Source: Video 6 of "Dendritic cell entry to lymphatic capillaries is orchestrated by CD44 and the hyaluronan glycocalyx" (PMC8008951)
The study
The authors study how dendritic cells, which carry antigens from tissues to lymph nodes through lymphatic vessels, interact with lymphatic endothelium, and test what the surface receptor CD44 and its ligand hyaluronan do in this. Here they use cultured human cells.

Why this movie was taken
It is part of the description of untreated cells, to follow CD44 on live dendritic cells. LPS-matured human monocyte-derived dendritic cells are on a confluent monolayer of human lymphatic endothelial cells, which is unstained and so not visible. Green: CD44, labelled with the FITC-conjugated antibody F10.44.2, which does not block CD44 function. Red: ICAM3, labelled with an APC-conjugated antibody and used as a marker of the uropod, the protrusion at the rear of a motile leukocyte. Overlap of the two appears yellow to orange. Single panel, spinning disc confocal time-lapse at 37 °C, a digital zoom of Video 5. The clock (h:min) runs from 00:00 to 01:00 over 31 frames, about 2 min apart. Scale bar 20 µm.

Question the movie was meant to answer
How are CD44 and ICAM3 distributed over the surface of the dendritic cells, and does this change as the cells move?

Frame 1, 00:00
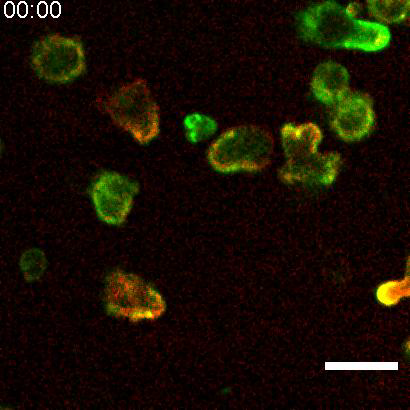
These mature dendritic cells sit on a living lymphatic endothelium, the surface they would meet when carrying antigen through a lymphatic vessel to the lymph node. A motile leukocyte normally pushes actin-rich protrusions forward and contracts actomyosin behind. In other leukocytes, ICAM3 and CD44 gather in the rear uropod, where ERM proteins can tether such receptors to cortical actin. CD44 also binds hyaluronan, so its position decides where a cell could engage that ligand on itself or on the endothelium. Following both receptors live tests whether CD44 has a fixed address or is redistributed as cells polarise and move.

At the start the population is mixed. Some cells are round, with CD44 and ICAM3 around most of the rim and dark interiors, as expected for surface receptors and little polarity. Others are polarised: the elongated cell near the centre carries both mainly along one end and flank, leaving its opposite end CD44-poor, and a cell at the field's edge concentrates both in a knob on a narrow neck, probably a uropod. The irregular cell or touching pair in the close-up has patches at several lobes. The CD44-to-ICAM3 balance differs greatly between cells. Front and rear remain provisional until the cells move.

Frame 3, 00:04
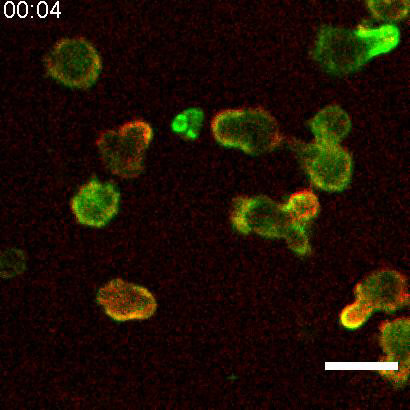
The polarised cells keep their receptor-rich poles while the rest of the cell reshapes, suggesting an anchored cap that travels with the membrane. The irregular cell shows this best and now looks more like one cell than a touching pair: its dim body extends away from a rounded CD44- and ICAM3-rich knob, which follows by more than 10 µm between 00:02 and 00:04. That fits a uropod pulled along by rear contraction, although CD44 also marks the body's far end. The two-lobed cell, which could instead be two rounded cells touching because each lobe has its own closed rim, keeps its richer lobe as it swings round, and the elongated cell keeps one CD44-poor end.

The edge cell complicates this: its bright knob lies on the side toward which the whole cell shifts, so it may be turning or loosely attached. Its receptors mark a pole, but not yet a proven rear. Fine differences between CD44 and ICAM3 rims may only reflect imperfect alignment of the two channels.

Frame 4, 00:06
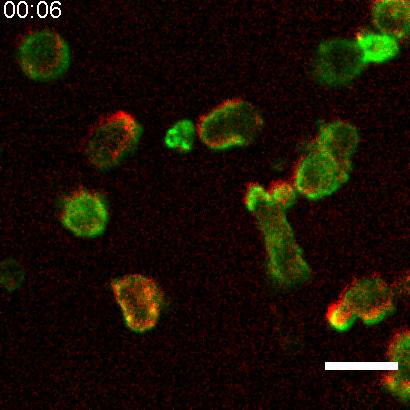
The irregular dendritic cell has repolarised within two minutes, and its receptor-rich membrane now looks more like a true rear. It extends a broad, dim column roughly 20 µm long, making the whole cell about 27 µm, and advances on the side where a small lobe stood at 00:04. Its two brighter lobes, formerly at opposite ends, come together at the trailing end. One is rich in CD44; the other is the knob carrying both receptors. Probably actin-driven protrusion enlarged the small lobe while cortical flow and contraction swept the older lobes rearward. CD44 is enriched there but not exclusive, since it still outlines the column.

This revises the 00:04 reading: the CD44-marked far end was at most a temporary front.

The edge cell's knob draws closer to its body and still leads its displacement, so a bright pole alone does not establish a rear. ICAM3 fringes lie on the same side of many cells, suggesting a channel offset rather than segregation from CD44.

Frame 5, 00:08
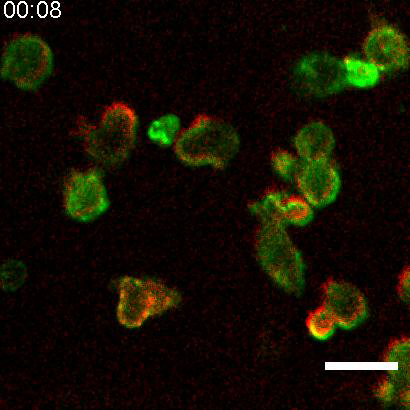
The irregular dendritic cell is probably drawing its rear in. Its front barely advances while the column shortens into a spindle with a pinched waist, and the ICAM3-rich knob moves about 5 µm toward the body and swells. Rear contraction pushing cortex and cytoplasm into the knob would do this. The neighbouring CD44-rich lobe loosens into a dimmer, ragged flap, so that CD44 patch is short-lived while the ICAM3 pole persists, with CD44 still on the knob's rim.

The cell nearest the lower left gives a cleaner polarity cue: it pushes out a pointed protrusion about 5 µm long, with the brighter CD44 and ICAM3 left along the older contour.

The edge cell's knob still leads on a tighter neck, but several cells, some nearly round, shift the same way while others stay put. Loosely attached cells are probably drifting, so displacement alone cannot identify a front. A small lobe appearing beside the two-lobed cell may have entered the focal plane.

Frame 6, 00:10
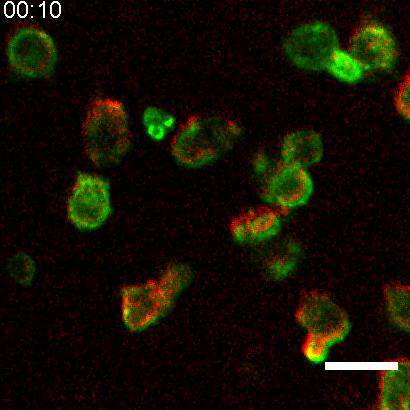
The dendritic cell nearest the lower left is now clearly polarising. Its small point has become a broad lobe whose tip advances about 7-8 µm and veers, probably through actin-driven protrusion. The old body hardly moves and keeps most of the CD44 and ICAM3, with only faint signal in the new front. This supports receptor retention behind the advancing membrane.

In the irregular cell, the knob and ragged flap gather into one compact cap rich in both receptors, as contraction at the rear would do. The spindle between this cap and a faint CD44 patch largely disappears. It has probably tilted out of the focal plane, so passage through the endothelium, or loss of CD44 there, cannot be inferred.

The edge cell's knob swings partly around its body on a broader, tapering neck that carries both receptors. It no longer points directly along the body's displacement, which weakens the earlier reading that it leads, but its receptor enrichment persists through the reorientation.

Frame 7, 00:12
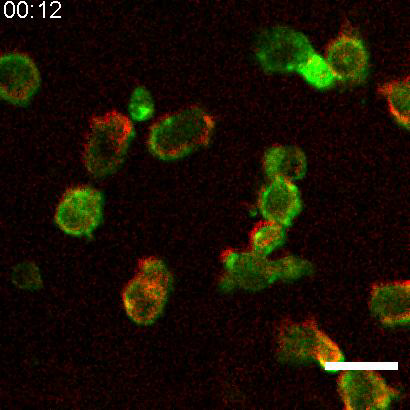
The irregular dendritic cell spreads into a branched, dim body about 25 µm across, probably through actin-driven protrusion in several directions. Its CD44- and ICAM3-rich knob stays compact on the opposite side, against its neighbour, while a smaller patch rich in both sits on another lobe. The cap has probably split, so receptor gathering at the rear is reversible. The body's return with weak CD44 supports the earlier view that it had left the focal plane.

The edge cell now looks more conventionally polarised: its body moves about 10 µm while the receptor-rich pole stays behind on a broad junction, as a uropod would. Neighbours also drift that way, so this is not yet proof of crawling.

The lower-left cell shortens its new lobe to a stub carrying both receptors. Its "clear" polarisation at 00:10 was therefore a transient protrusion, and receptor exclusion from that front did not last.

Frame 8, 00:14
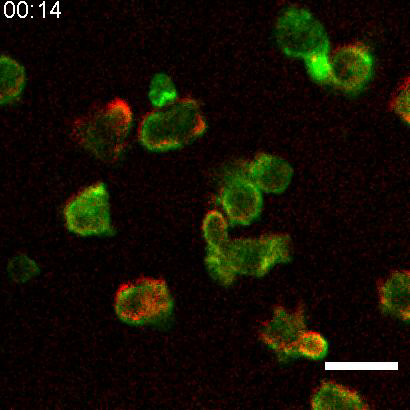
The dendritic cell with the brightest CD44 pole holds that pole still against a round neighbour while its dim body swings round it. The body moves about 6 µm, but its distance from the pole stays near 10 µm and the junction narrows to a neck, so the body pivots rather than crawling away. The neighbour moves a different way, so shared drift cannot explain this; the pole is probably held by adhesion to the neighbour or the endothelium. The edge cell, now beside the scale bar, makes the better case for receptors marking a rear: its spiky, receptor-poor body leads, and a rounded CD44- and ICAM3-rich knob follows.

The irregular cell's knob swings about 15 µm to one end of its body, staying beside the neighbour, which moves about 10 µm the same way. Adhesion to that neighbour may be pulling it, so not all knob movement need be self-generated.

CD44 and ICAM3 need not match. One cell gathers ICAM3 into a cap with little CD44, and a formerly round cell extends a corner bright in CD44, so CD44 is not excluded from every protrusion.

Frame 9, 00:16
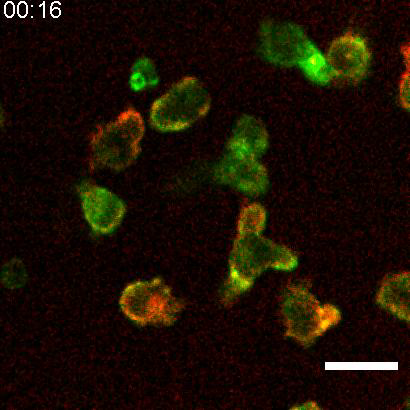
The irregular dendritic cell draws its broad body into three arms within two minutes, probably as the cortex contracts between its lobes. Its ICAM3- and CD44-rich knob stays compact but swings about 10 µm. The round neighbour moves at an angle to it and the gap between them is under 2 µm, so passive pulling by the neighbour looks less likely but is not excluded. CD44 brightens at the other two ends: one also carries ICAM3, the other has much less. CD44 can therefore concentrate at several lobes of one cell and is not confined to the ICAM3 knob.

The cell with the brightest CD44 pole behaves more consistently: its body swings back about 5 µm, again at an unchanged distance, while the pole stays against its neighbour. This strengthens the reading of an anchored pole, though not of a rear left behind by an advancing cell.

The cell by the scale bar weakens the link between knob and rear. It now shifts toward its knob, which broadens into an angular cap, so the 00:14 front-rear assignment did not hold. The CD44-rich corner seen at 00:14 was also transient: that cell is now teardrop-shaped with a dim tip.

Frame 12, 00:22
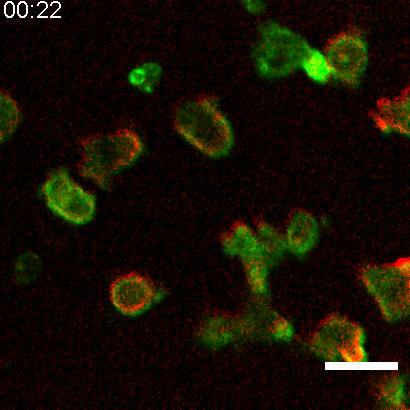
The teardrop-shaped dendritic cell turns its dim tip into a working front and crawls about 10 µm. By 00:18 the tip swells into a lobe while the CD44-rimmed rear rounds up behind a narrow waist. The rear then follows, and the cell is a compact oval by 00:22. Actin-driven protrusion followed by actomyosin contraction would produce this sequence, and its neighbour's much smaller shift argues against simple drift.

Receptor poles differ in lifetime. The brightest CD44 pole, which also holds about twice as much ICAM3 as its own body although weakly beside its CD44, stays against its neighbour as that body reshapes, consistent with an adhesive anchor. The cell by the scale bar loses most of its ICAM3 cap by 00:20 and has a strong one again at 00:22, still on the side toward which it shifts, so the cap can be remade or swing out of focus. The lower-left cell rounds up, its ICAM3 patch giving way to a ring and a small ICAM3-poor, CD44-positive bud.

Near the centre, the two-lobed and irregular cells move rapidly and crowd together between 00:20 and 00:22, making lobe identities uncertain.

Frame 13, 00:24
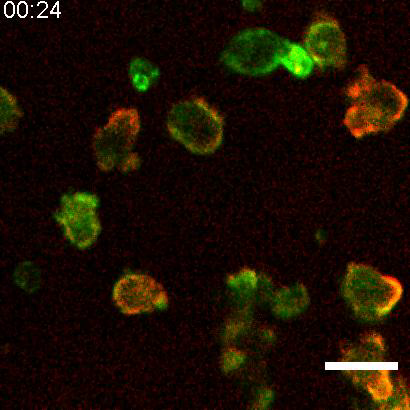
Dendritic cells keep crawling with receptor caps in place, and one at the right margin gives a clear rear. Its body advances about 5 µm while a crescent rich in both ICAM3 and CD44 caps the trailing side, as rear contraction holding cortex-tethered receptors would leave it. The cell by the scale bar contradicts a simple rule: it moves about 10 µm with its double-positive knob still leading, perhaps passively or while turning.

The brightest CD44 pole is no longer a fixed anchor, which revises the earlier reading. It travels about 5 µm behind its rounding body, and the attached neighbour moves the same way. The pole may be towing the neighbour through adhesion, though shared drift is possible.

The lower-left cell's bud merges into a broader end carrying ICAM3 too, so that segregation was brief. The central cells appear as separate patches joined by faint signal, probably arms crossing the focal plane rather than fragmentation.

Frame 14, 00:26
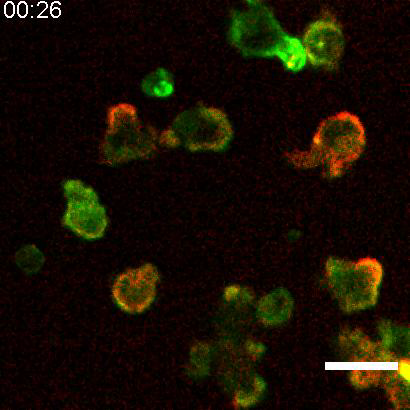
The ICAM3-rich dendritic cell in the upper right crawls about 14 µm in two minutes, extending a ragged arm and a shorter lobe on the leading side while its body rounds up behind. Actin-driven protrusion followed by rear contraction would do this. Nearby cells shift much less or in other directions, so common drift is unlikely. A strong ICAM3 crescent with weaker CD44 stays on the trailing side, as for a retained cap, yet both leading lobes also carry ICAM3, so even this uropod marker is only enriched at the rear.

The brightest CD44 pole barely shifts while its body swings about 5 µm round it on a drawn-out neck, coming no farther away, so it again acts as a pivot after travelling at 00:24. Its round neighbour holds a compact internal spot positive for both receptors, possibly internalised membrane. Another cell gathers ICAM3 into a knob as its body spreads toward an oval neighbour; the small double-positive lobe between them could belong to either. The strongly CD44-positive cell at the left extends a CD44-bearing lobe while ICAM3 stays mainly on the opposite rim, so the receptors can partly separate.

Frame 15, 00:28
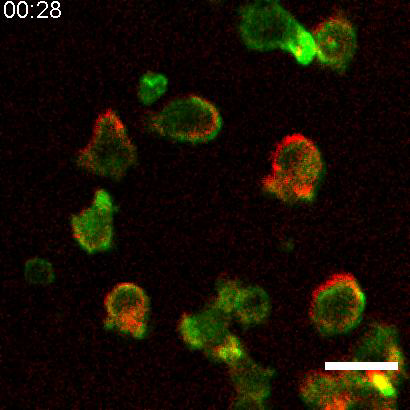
The ICAM3-rich dendritic cell completes a crawling step. It had sent out arms, and its body now advances about 13 µm the same way while they shorten into stubs. Actomyosin contraction pulling the rear forward would do this. ICAM3 still caps much of the trailing side, but a strong patch also sits in a leading stub, so the marker alone cannot locate a uropod.

Two cells near the scale bar must be kept apart. The knobbed cell followed there until 00:24 has met a cluster of cells at the lower right, where a large patch rich in both receptors sits among the touching membranes. The cell just above is the one whose crescent trailed at the right margin at 00:24. Its ICAM3 knob and CD44-positive corner give way to a rounded outline with a receptor crescent still behind as it moves about 7 µm. The separate ICAM3 and CD44 fringes there match an offset shared by other cells, so they are not segregation.

The CD44-rich left cell narrows its lobe to a knob and shifts away from it, so calling that lobe an extension at 00:26 may have mistaken a rear for a front. The brightest CD44 pole, its body and the neighbour shift together about 3 µm, compatible with adhesion or drift.

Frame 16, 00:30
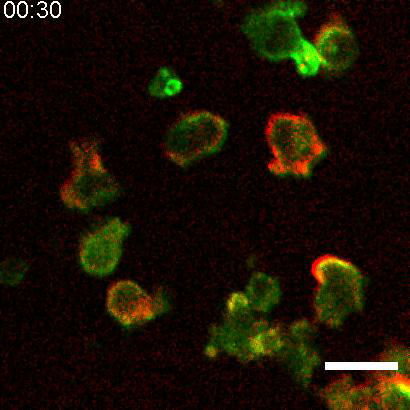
The dendritic cell by the scale bar gathers its broad ICAM3 crescent into a compact, overhanging cap, with CD44 now bright along the same arc. Its body draws out into a dimmer, ragged outline, probably as cortical flow and contraction concentrate tethered receptors at one pole. The cap side advances about 5 µm, however, so the crescent I called "behind" at 00:28 is not a settled rear.

The upper-right ICAM3-rich cell reverses by about 6 µm. Its former leading stubs now trail and remain ICAM3-rich, but the opposite rim is rich too, suggesting that direction can switch faster than receptors are cleared.

Two left-hand cells show more conventional rears. One moves about 9 µm, trailing a ragged ICAM3-positive tail, although a leading lobe also carries ICAM3. The CD44-rich cell's knob follows its body, supporting the revised rear reading, while its CD44 becomes more even. The lower-left cell extends a dim, ICAM3-poor lobe with its ICAM3 patch at the base.

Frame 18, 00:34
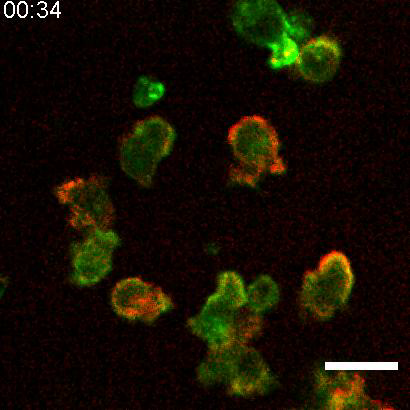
The oval dendritic cell left of the ICAM3-rich one now gives a clean example of polarised movement. It extends a dim, blunt lobe and advances about 13 µm, fastest in the first two minutes, while a thin crescent carrying CD44 and ICAM3 stays on the opposite flank. Actin-driven protrusion with tethered receptors left behind would do this. Many cells above it share a 4-6 µm shift the same way, so drift may contribute, and the brightest CD44 pole moving with its body and neighbour says little.

The capped cell by the scale bar spreads a dim, ragged side by 00:32 and draws it in again by 00:34. Its ICAM3- and CD44-rich cap rounds over, but the cell shifts first toward the cap and then back, for a net move of only about 2 µm, so the pole can be called neither front nor rear here.

The left ICAM3-positive cell sends a lobe toward the CD44-rich cell and meets it, its strongest ICAM3 corner trailing. The CD44-rich cell's knob briefly lengthens toward that neighbour, then shortens. The lower-left cell's ICAM3-poor lobe shrinks to a tip carrying both receptors, so that separation was again temporary.

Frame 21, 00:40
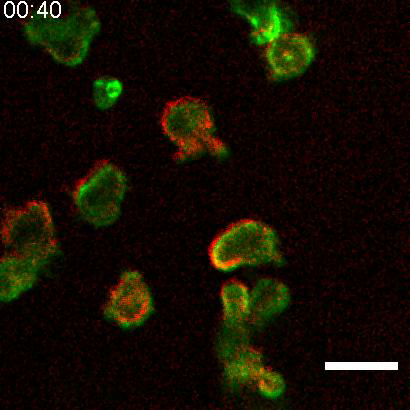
Capped dendritic cells travel fast here, but their caps do not stay behind. The cell by the scale bar moves about 25 µm, fastest after 00:36, and bends into a bean shape. Its ICAM3- and CD44-rich arc swings about a quarter turn and leads, with the dimmer, ragged end trailing, so the trailing crescent this cell showed at 00:24 is not a fixed rear. Cortically tethered receptors would stay clustered like this while the whole cell turned.

The ICAM3-rich cell accelerates the same way, covering about 20 µm, with a forked, ICAM3-positive tail behind but ICAM3 on its leading rim too. The oval cell and the touching left-hand pair also shift this way, whereas the lower-left cell and central knob barely move. That excludes a shift of the whole field; these cells are probably crawling, though a local flow moving loosely attached cells remains possible. ICAM3 fringes outside CD44 lie on the same side even of cells that move differently, favouring imperfect channel alignment over true segregation.

The lower-left cell's ICAM3-poor lobe re-extends at 00:36 and is gone by 00:38, so that front remains transient.

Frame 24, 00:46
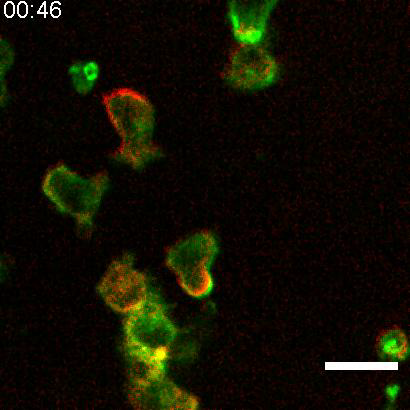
The cell that was bean-shaped gathers its receptor-rich arc into a uropod-like knob. Moving about 14 µm in four minutes, mostly cap-first, it narrows behind the arc until, by 00:44, CD44 and ICAM3 both outline a compact lobe. The dim body then shifts 4-5 µm one way while the lobe swings the other and lags. Cortical contraction squeezing one tethered pole would do this, so the cap probably leads during a turn and becomes a rear again.

The lower-left cell extends ragged, ICAM3-poor fingers opposite its double-positive rim, then advances about 4 µm toward them as the crowded group reaches its other side.

The ICAM3-rich cell breaks the pattern: it travels about 16 µm with its strongest ICAM3 crescent ahead and a dimmer tail carrying both. The oval cell also trails two prongs from a brighter leading rim. Shared drift may contribute.

The brightest CD44 pole and its neighbour move about 10 µm while still touching, supporting adhesion. In the crowded central group, a compact double-positive spot is present at 00:42 and still there at 00:46 where cells meet, either a cap or overlapping membranes.

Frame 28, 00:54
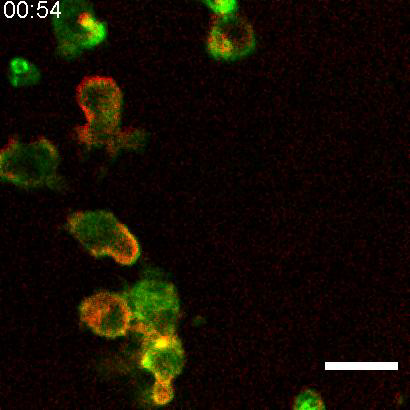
The cell that gathered a uropod-like knob now crawls with it behind, the most sustained front-rear polarity since the knob formed. It first shifts a few micrometres knob-first, yet by 00:48 extends a dim arm sideways. The body follows that arm, gaining more than 20 µm after 00:50, while the CD44- and ICAM3-rich lobe swings round to trail. Actin-driven protrusion probably set the new direction and rear contraction brought the tethered cap into line. Several neighbours drift the same way, though less far.

The ICAM3-rich cell remains the exception: its ICAM3 crescent leads as its tail narrows to a neck reaching the oval cell at 00:52, then spreads into ragged, double-positive lobes.

In the central group, the double-positive spot persists at the contact as cells rearrange. The lower cell also carries a small double-positive knob on a narrow neck at its other end, so both receptors can concentrate at two sites, probably one junctional and one uropod-like.

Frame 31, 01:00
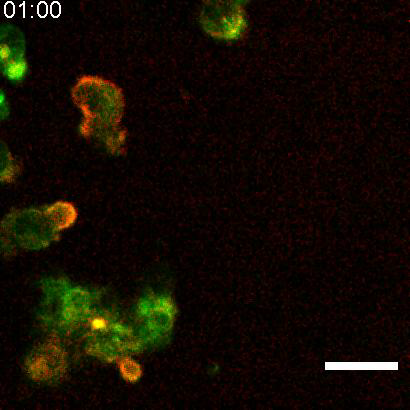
The dendritic cell with the uropod-like knob gives the movie's clearest sustained rear. It crawls about 19 µm body-first, covering 5-8 µm every two minutes, and its CD44- and ICAM3-rich lobe trails throughout, rounding into a tighter knob by 01:00. Actin-driven protrusion ahead and contraction around a cortex-tethered cap probably maintain this. The oval cell and others at the left move the same way, so drift may add distance, but the ICAM3-rich cell makes almost no net progress while keeping its crescent and drawing in its tail. Its cap therefore persists without migration and should not be called a front.

The crowded group shifts as a unit between 00:56 and 00:58, and the compact double-positive spot goes with it by about 16 µm, which favours a stable cap, contact or internal store over chance membrane overlap. The ICAM3-rich knob appears on different sides, so its identity is uncertain.

Over the hour, CD44 often joins ICAM3 in mobile caps, but it also marks other lobes and contacts.

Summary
Mature dendritic cells on lymphatic endothelium repeatedly break and rebuild their polarity, carrying CD44 and ICAM3 in mobile surface patches. Actin-driven protrusion probably extends the dim lobes, while cortical flow and actomyosin contraction gather tethered receptors elsewhere; neither actin nor myosin is imaged. At 00:00, cells with receptors around the rim sit beside cells with receptor-rich poles. The irregular cell draws its lobes together at 00:06, compacts them into a cap by 00:10 and branches again at 00:12. The teardrop-shaped cell crawls about 10 µm between 00:16 and 00:22. Another cell enters from the right margin with both receptors in a trailing crescent at 00:24. That cap leads around 00:40, narrows into a knob by 00:44 and trails steadily from 00:54 to 01:00, the clearest uropod-like rear. Meanwhile several cells form crowded groups with bright spots at contacts. Some neighbours shift together, but others stay put and the wider view of the same culture shows only about 1 µm of shared movement per interval, so general drift explains little of the longer steps. Cells sometimes leave the focal plane. Endothelial crossing cannot be judged.

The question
The movie answers this partly. CD44 outlines most dendritic cells and is often enriched with ICAM3 in one pole (00:10, 00:24, 00:34). Its distribution clearly changes: patches merge, split, swing around the cell and fade within minutes. At 01:00 the trailing knob carries both receptors while the leading body is dimmer, supporting CD44 enrichment in a uropod. Even the brightest CD44 pole, weak in ICAM3 overall, holds about twice as much ICAM3 as its own body; a small CD44-bright, lobed body with almost no ICAM3 signal shows this is not leakage between channels. CD44 is not confined to such poles: it also marks the rest of the surface, other lobes and contacts, and one cell makes an ICAM3 cap with little CD44 (00:14). A review from this field describes dendritic cells attaching by the uropod, with CD44 almost exclusively there [PMC8393520]; this movie shows enrichment rather than exclusivity. Caps sometimes lead, as around 00:40. The single focal plane, and an ICAM3 image offset by 1 µm or more in some frames in the same direction on all cells, limit fine separation of the receptors. The movie does not test CD44 function or hyaluronan binding.

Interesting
First, receptor caps outlast changes of direction. One cell's cap trails at 00:24, leads near 00:40 and trails again by 00:54; the ICAM3-rich cell keeps its crescent with little net progress at 01:00. Cortical tethering may persist independently of steering. Persistence is well supported, the mechanism a guess. Image actin, myosin and phosphorylated ERM, with fiducial beads to subtract drift. Bivalent antibodies can themselves cap receptors, so repeat with Fab fragments or tagged CD44.

Second, one cell's brightest CD44 pole stays against a round neighbour from about 00:08 until it leaves the field, and the wider view shows them still together at 01:00. Around 00:12-00:16 the body swings about the pole at a nearly constant distance of 10 µm, like a pivot. It could be an adhesive uropod; contact is fairly clear, adhesion uncertain. Digest hyaluronan or block CD44, then measure contact lifetime.

Third, a compact double-positive spot persists within the crowded group from about 00:42 to 01:00, including a rapid displacement with the group. It could be a junctional cap, a uropod or internalised receptor; the round neighbour's internal double-positive spot shows that such spots need not lie at contacts. I have low confidence in choosing. Three-dimensional imaging with differently labelled cells and acid stripping of surface antibody would distinguish these.

